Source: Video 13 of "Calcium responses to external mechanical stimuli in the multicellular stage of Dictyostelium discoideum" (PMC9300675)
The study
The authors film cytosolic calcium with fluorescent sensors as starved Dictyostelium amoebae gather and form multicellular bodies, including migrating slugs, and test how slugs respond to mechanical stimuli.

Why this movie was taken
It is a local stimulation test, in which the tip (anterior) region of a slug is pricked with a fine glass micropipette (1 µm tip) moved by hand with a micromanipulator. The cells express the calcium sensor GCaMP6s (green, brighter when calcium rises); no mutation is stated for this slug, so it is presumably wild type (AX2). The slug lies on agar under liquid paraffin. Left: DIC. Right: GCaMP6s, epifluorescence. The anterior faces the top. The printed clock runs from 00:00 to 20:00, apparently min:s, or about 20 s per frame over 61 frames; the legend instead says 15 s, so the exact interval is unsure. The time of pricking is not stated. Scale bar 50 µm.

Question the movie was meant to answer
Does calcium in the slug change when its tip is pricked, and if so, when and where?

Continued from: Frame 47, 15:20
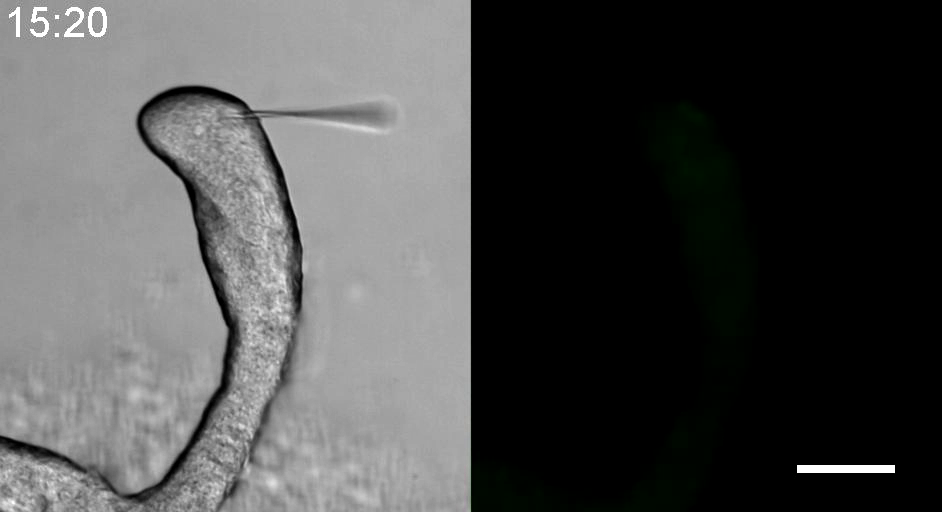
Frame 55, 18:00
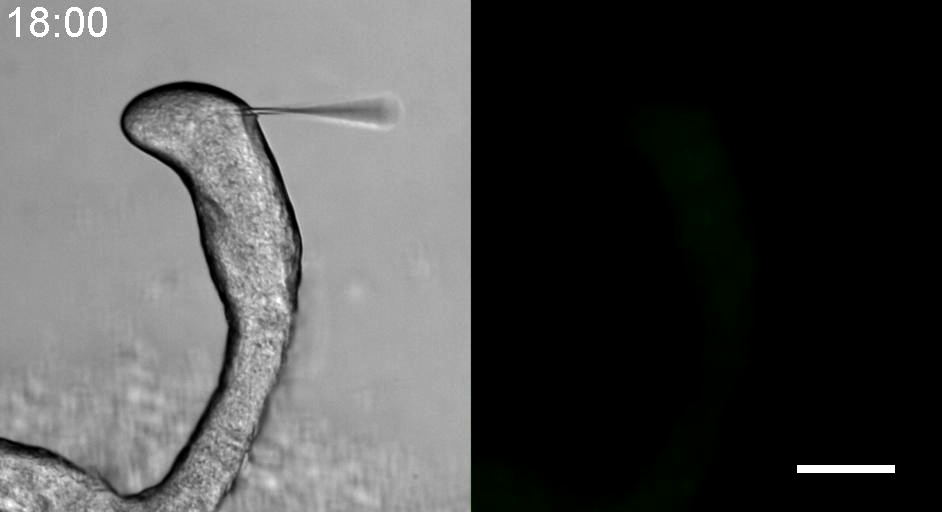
The slug is completing its turn: cells keep extending the far side of the anterior, so the former side lobe is now its leading end, pointing almost directly away from the pipette. The lobe gains about 9 µm, or 3 to 3.5 µm/min, while the old apex moves only about 2 to 3 µm. The flank behind the lobe curves more deeply. The outline of the rear body hardly changes, but tissue inside it streams forward at about 1.5 to 1.8 µm/min and drifts sideways nearer the tip, feeding the lobe. This continuing supply and steady outgrowth favour active crawling in a new direction over a brief passive push. The tip organizer has probably been reoriented with the prestalk cells, but no marker shows that here.

A grey strip opens beneath the pipette-side surface just behind the entry point, probably as cells shift away from the sheath toward the lobe, although tilting of that surface could look similar.

The small GCaMP6s crescent at the apex fades over the next 40 to 60 s and the anterior then stays low. Because it built up and faded over several frames at one place, it was probably a weak, local rise near the wound rather than a single-frame artefact, though focus cannot be excluded. The turn continues without a detectable calcium wave.

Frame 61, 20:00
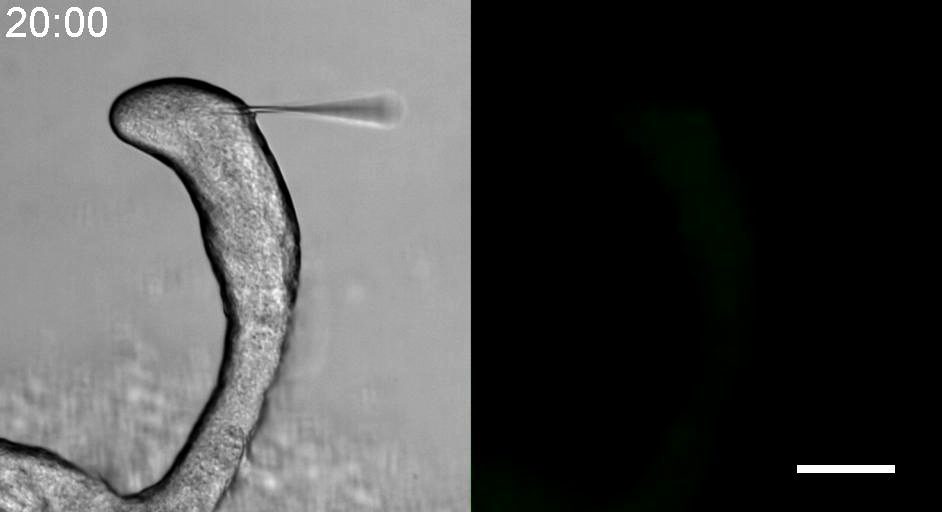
The slug keeps advancing in its new direction, with anterior cells extending the lobe away from the pipette by about another 6 µm. The pace, just under 3 µm/min, is about a third below that at the start of the turn. Gradual slowing alone could suit a passive component, but tissue along the body still streams forward at roughly 1.5 to 2 µm/min, so sustained crawling remains the better explanation. The old apex gains only about 2 µm. The fold on the concave flank gradually smooths out and the grey strip behind the entry point narrows to almost nothing. Cells are probably filling in the bend beneath the sheath, so the strip was a temporary gap or surface tilt, not lasting separation.

GCaMP6s stays near baseline in the anterior, with no new wave even though the pipette point remains inside. The prick therefore gave one calcium wave, strong to about 90 µm back and clearing in just over two minutes, with a weak fringe beyond. Forward movement of the anterior stalled during it, and the turn became visible minutes later. Calcium might have helped cause both, but holding and obstruction by the pipette could suffice; without a comparison slug, this movie cannot separate them.

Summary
The slug is a body of separate Dictyostelium amoebae crawling together in a sheath. Each cell keeps its cytosolic calcium low until channels open. Until 06:40 the intact slug crept forward at about 1.6 µm/min near rest, apart from isolated flickers about one cell wide, notably at one flank at 00:20 and at the other from about 04:00 to 06:20. Between 06:40 and 07:00 the pipette entered the tip and pushed it back about 10 µm, compressing the body behind, and cells near the entry raised calcium strongly. The rise swept backward through the anterior at 07:20 and 07:40, slowed by 08:00 and stopped as a strong response about 85 to 90 µm behind the apex; scattered cells out to about 125 µm still rose weakly until 08:40. The tissue held its new position during this spread, so a signal probably passed between cells, although the tip seems to have moved again at 07:20 and delayed strain remains possible. The first responders cleared first, and the anterior was near rest by about 09:20 with the pipette still inside, except for a crescent near the wound that faded by 11:00. Forward movement of the front 75 µm or so stalled from the prick until about 10:00, while tissue further back kept coming. It then resumed, and the anterior broadened and turned away from the pipette, with its leading lobe slowing from about 4 to 3 µm/min by 20:00. No second wave followed, only a weak local brightening at the apex around 15:20.

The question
Yes: calcium rises when the tip is pricked. The movie answers when and where clearly for this slug, but the mechanism only partly. At 06:40 the pipette is outside and the tip is at rest; at 07:00 it is inside and GCaMP6s is bright beside it. Frames 07:20 to 08:00 show spread through the anterior, and 08:20 to 09:20 show recovery. The body beyond about 130 µm shows no rise. The whole response lasts about 140 s by the printed clock, or about 105 s if frames are 15 s apart. In another recording from the same study a slug tip shows a similar burst with no pipette in view, so tips can fire for other reasons, but the timing here ties this burst to the prick. One slug without a touch-only control cannot separate membrane damage from deformation, or identify the messenger. In other slugs, mechanical responses draw on both calcium entry and stores (PMC11274586).

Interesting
1. The strong wave stops within about 90 µm of the apex. Prestalk cells may be more excitable than those behind, or the messenger may fade with distance. Other work reports larger mechanical calcium responses in prestalk than in prespore cells (PMC11274586). In the companion recording of a slug pricked in its posterior, calcium also rises, but over only about 40 µm. The stop is clear and its cause is a guess. Pricking at several distances in slugs with a prestalk or prespore marker would help.

2. Cells in the anterior stop moving forward for about three minutes after the prick, roughly where calcium rose strongly, while cells further back slow much less. Calcium could pause crawling, or the pipette could simply block the tip. I am confident of the stall and unsure of its cause. Withdrawing the pipette at once, or blocking the calcium rise with the pipette left in, would separate these.

3. The slug turns away from the pipette minutes after calcium has recovered. This could be a delayed response to the prick or simply crawling around an obstacle. I am confident of the turn and unsure of its cause. Placing the pipette as an uninserted barrier would be a useful comparison.

4. Before the prick, single cells flicker, one for about two minutes, without visible spread. Starting a relay may need many cells at once, or these sites may lie in less responsive tissue. With so few events, confidence is low. Raising calcium optically in one cell or in groups, at the tip and further back, would test this.

